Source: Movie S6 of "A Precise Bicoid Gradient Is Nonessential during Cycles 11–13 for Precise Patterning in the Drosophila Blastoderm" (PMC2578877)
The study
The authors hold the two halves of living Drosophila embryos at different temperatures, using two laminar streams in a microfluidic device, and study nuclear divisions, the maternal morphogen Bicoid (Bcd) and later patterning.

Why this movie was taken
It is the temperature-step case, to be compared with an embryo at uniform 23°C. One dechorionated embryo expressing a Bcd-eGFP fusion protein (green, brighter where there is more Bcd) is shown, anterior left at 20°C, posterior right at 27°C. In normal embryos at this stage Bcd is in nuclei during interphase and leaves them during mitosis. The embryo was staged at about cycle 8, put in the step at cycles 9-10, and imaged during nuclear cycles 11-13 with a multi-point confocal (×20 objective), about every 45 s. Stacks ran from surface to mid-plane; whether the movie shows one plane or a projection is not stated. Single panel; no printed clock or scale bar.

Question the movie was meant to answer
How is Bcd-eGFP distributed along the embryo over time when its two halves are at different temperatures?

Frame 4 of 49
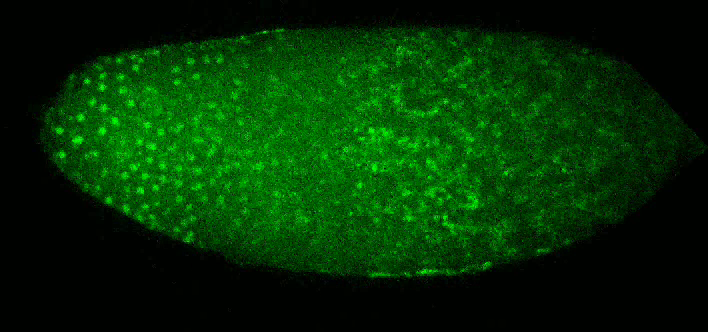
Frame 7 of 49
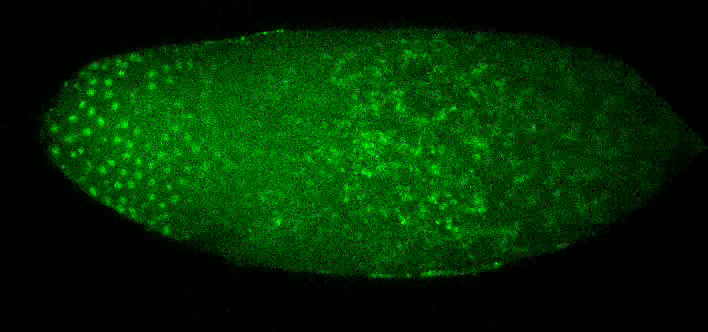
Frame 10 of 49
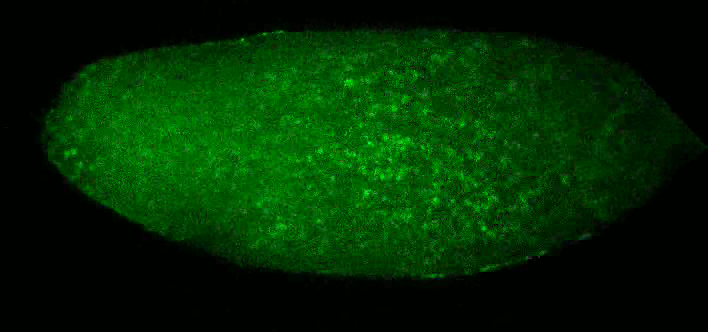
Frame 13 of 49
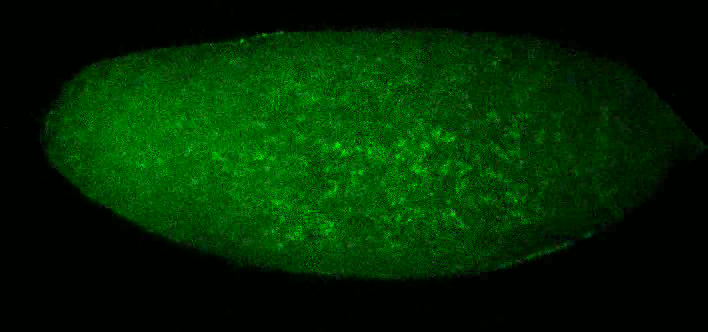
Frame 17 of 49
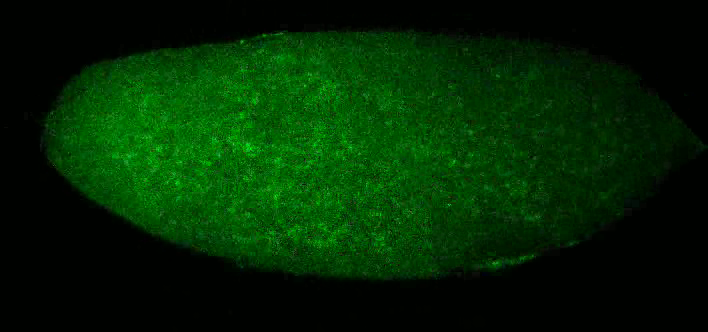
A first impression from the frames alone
Nuclei nearest the warm side seem to stay without Bcd longer, and hold it for less time, than nuclei at the cool pole. Seen: in the first round the rear region has emptied by about frame 4-7 and refills near frame 20, while the pole empties near frame 11 and refills near frame 21-22. In the second, the rear dims from about frame 24-27 and refills near 41-43, while the pole empties near 34-35 and refills near 46. The wave is thus slow on release and faster on refilling. Established: warmth normally shortens mitosis, so the warm-facing nuclei might be expected to have the shorter open period. Inference: mitotic exit may be more strongly synchronised than entry, leading nuclei may wait in mitosis, import may be slow where Bcd is low, or early rear fading may not be mitotic.

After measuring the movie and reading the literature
Most warm-derived nuclei hold Bicoid more briefly
In one fly embryo kept cool in front and warm behind, nuclei that started nearest the warm half held the protein Bicoid for less time than the rest when followed individually, but much of the apparent early emptying of the rear comes from nuclei sliding forward, and a longer Bicoid-free period there remains unproven.

The claim has two parts: nuclei facing the warm half hold Bicoid for less time, and stay without it longer. The decisive test of the second part, following nuclei through the second division, failed because contrast was too low. There is one Bicoid step embryo and no separate import marker.

At fixed places the second round looks as described: the gap is 13 frames near the pole and 19-21 at x=282-327 px. The first round does not show it: 14 frames at the pole, 13-15 at x=177-237, with texture spoiling the measure further back.

A fixed place is not a fixed nucleus. The sheet slides towards the cool pole at 10-16 px per frame, and this drift makes up 61% of the rear edge's retreat in frames 20-30. The remainder is a real wave of loss. I therefore followed nuclei from frame 23 in both directions. In the two rearmost groups, 25 of 27 scored nuclei held Bicoid for 9 frames or less, against 39 of 162 further forward. Twelve of 39 rear nuclei could not be scored, mostly the dimmest. So the shorter hold survives, for nuclei that began near x=365-392. Nuclei refilling at x=293-331 kept Bicoid 11-13 frames, as at the pole, although a fixed place at x=282 suggests about 6.

Shorter interphase in warmth is the simple reading, but temperature as the cause is inferred: these nuclei moved mainly through the cool half while followed.

The longer empty period is unproven, and the evidence is mixed. In its favour, back-tracked first gaps are 1.2-3.0 frames longer in all six groups behind the pole, some 40% nuclei in Fig 3F dim earlier in the first division, and the histone low phase averages 9.6 frames towards the warm end against 8.1 at the cool end. Against it, the longest first gap is mid-array rather than rearmost; followed 40% nuclei in Fig 3F do not dim earlier in the second division, and recover with the pole; and the authors' phase map has a narrower telophase at the warm pole. In the uniform control the gap also grows towards the weak-signal rear, though there the pole refills first, so late visibility contributes.

In cycle 12 followed nuclei return within 2.7 frames but lose Bicoid over 7.4. These are different mitoses, and a shorter warm interphase suffices; special synchrony of exit is not needed.

Known work fits. The source reports the motion and faster warm divisions; normal mitotic waves displace nuclei, with one speed for metaphase and anaphase. What is added is holding time by origin in 189 scored nuclei of one embryo, an ordinary result.

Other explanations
1. Truly longer open mitosis in warm-derived nuclei, in either round (about 20%). For: round-2 fixed gap 19-21 versus 13 frames; round-1 followed gaps +1.2-3.0; early dimming of some 40% nuclei in Fig 3F; histone low phase 9.6 versus 8.1. Against: rearmost groups are not the longest in round 1; in Fig 3F the 40% nuclei do not dim earlier in the second division; Fig S3 shows telophase narrower at the warm pole. Low histone signal is not the same as open mitosis.
2. Late visibility of refilling where Bcd is low (likely part cause, about 50%; main cause about 10%). For: uniform control gap also rises at the low-Bcd rear. Against as main: in the step the rear refills before the pole.
3. More synchronous exit than entry (about 15%). For: in followed cycle-12 nuclei return spans 2.7 frames (18.9-21.6) and loss 7.4 (25.8-33.2). Against: these are exit from one mitosis and entry to the next, so a shorter warm interphase alone produces it; histone fall and rise sweep with similar lags.
4. Tracking or visibility loss in dim rear nuclei (about 20% for the 310-335 group). For: 11 of 27 there were unscored; match scores fall to 0.6-0.7 as they fade. Against: 290-310 group, 11 of 12 scored, shows the same (10 of 11 at 9 frames or less).
5. Bleaching or display scaling: unlikely; spots return and own-peak thresholds were used.

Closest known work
Nearest: PMC2578877 (source, opened): same embryo, motion and six followed nuclei (3 at 5%, 3 at 40%). Left as new: holding time by origin for 189 scored nuclei and the drift share of edge retreat. 
PMC3813724 (opened, passages): at uniform temperature metaphase and anaphase waves have identical speeds and both displace nuclei; no step, no Bcd. 
PMC8641897 (opened, passages): collective nuclear motion after each metaphase in normal embryos; no step. 
PMC13197460 (abstract only): uniform heat disrupts nuclear divisions. 
Seven searches found no paper on Bcd-free time in a temperature step.

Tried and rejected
Cumulative nuclear counts to map nuclei across division 12-13: counts at matched edges are not conserved and spurious spots fill the rear. Patch matching in frames 34-43: sticks at zero. Fixed thresholds behind x=340: amplitude near background. First integration script failed on missing values, redone in a check. My first reading that histone low phase and followed round-1 gaps showed no trend was dropped after checking. Movie S4 opened, kymograph only; a later partial division, not a test.

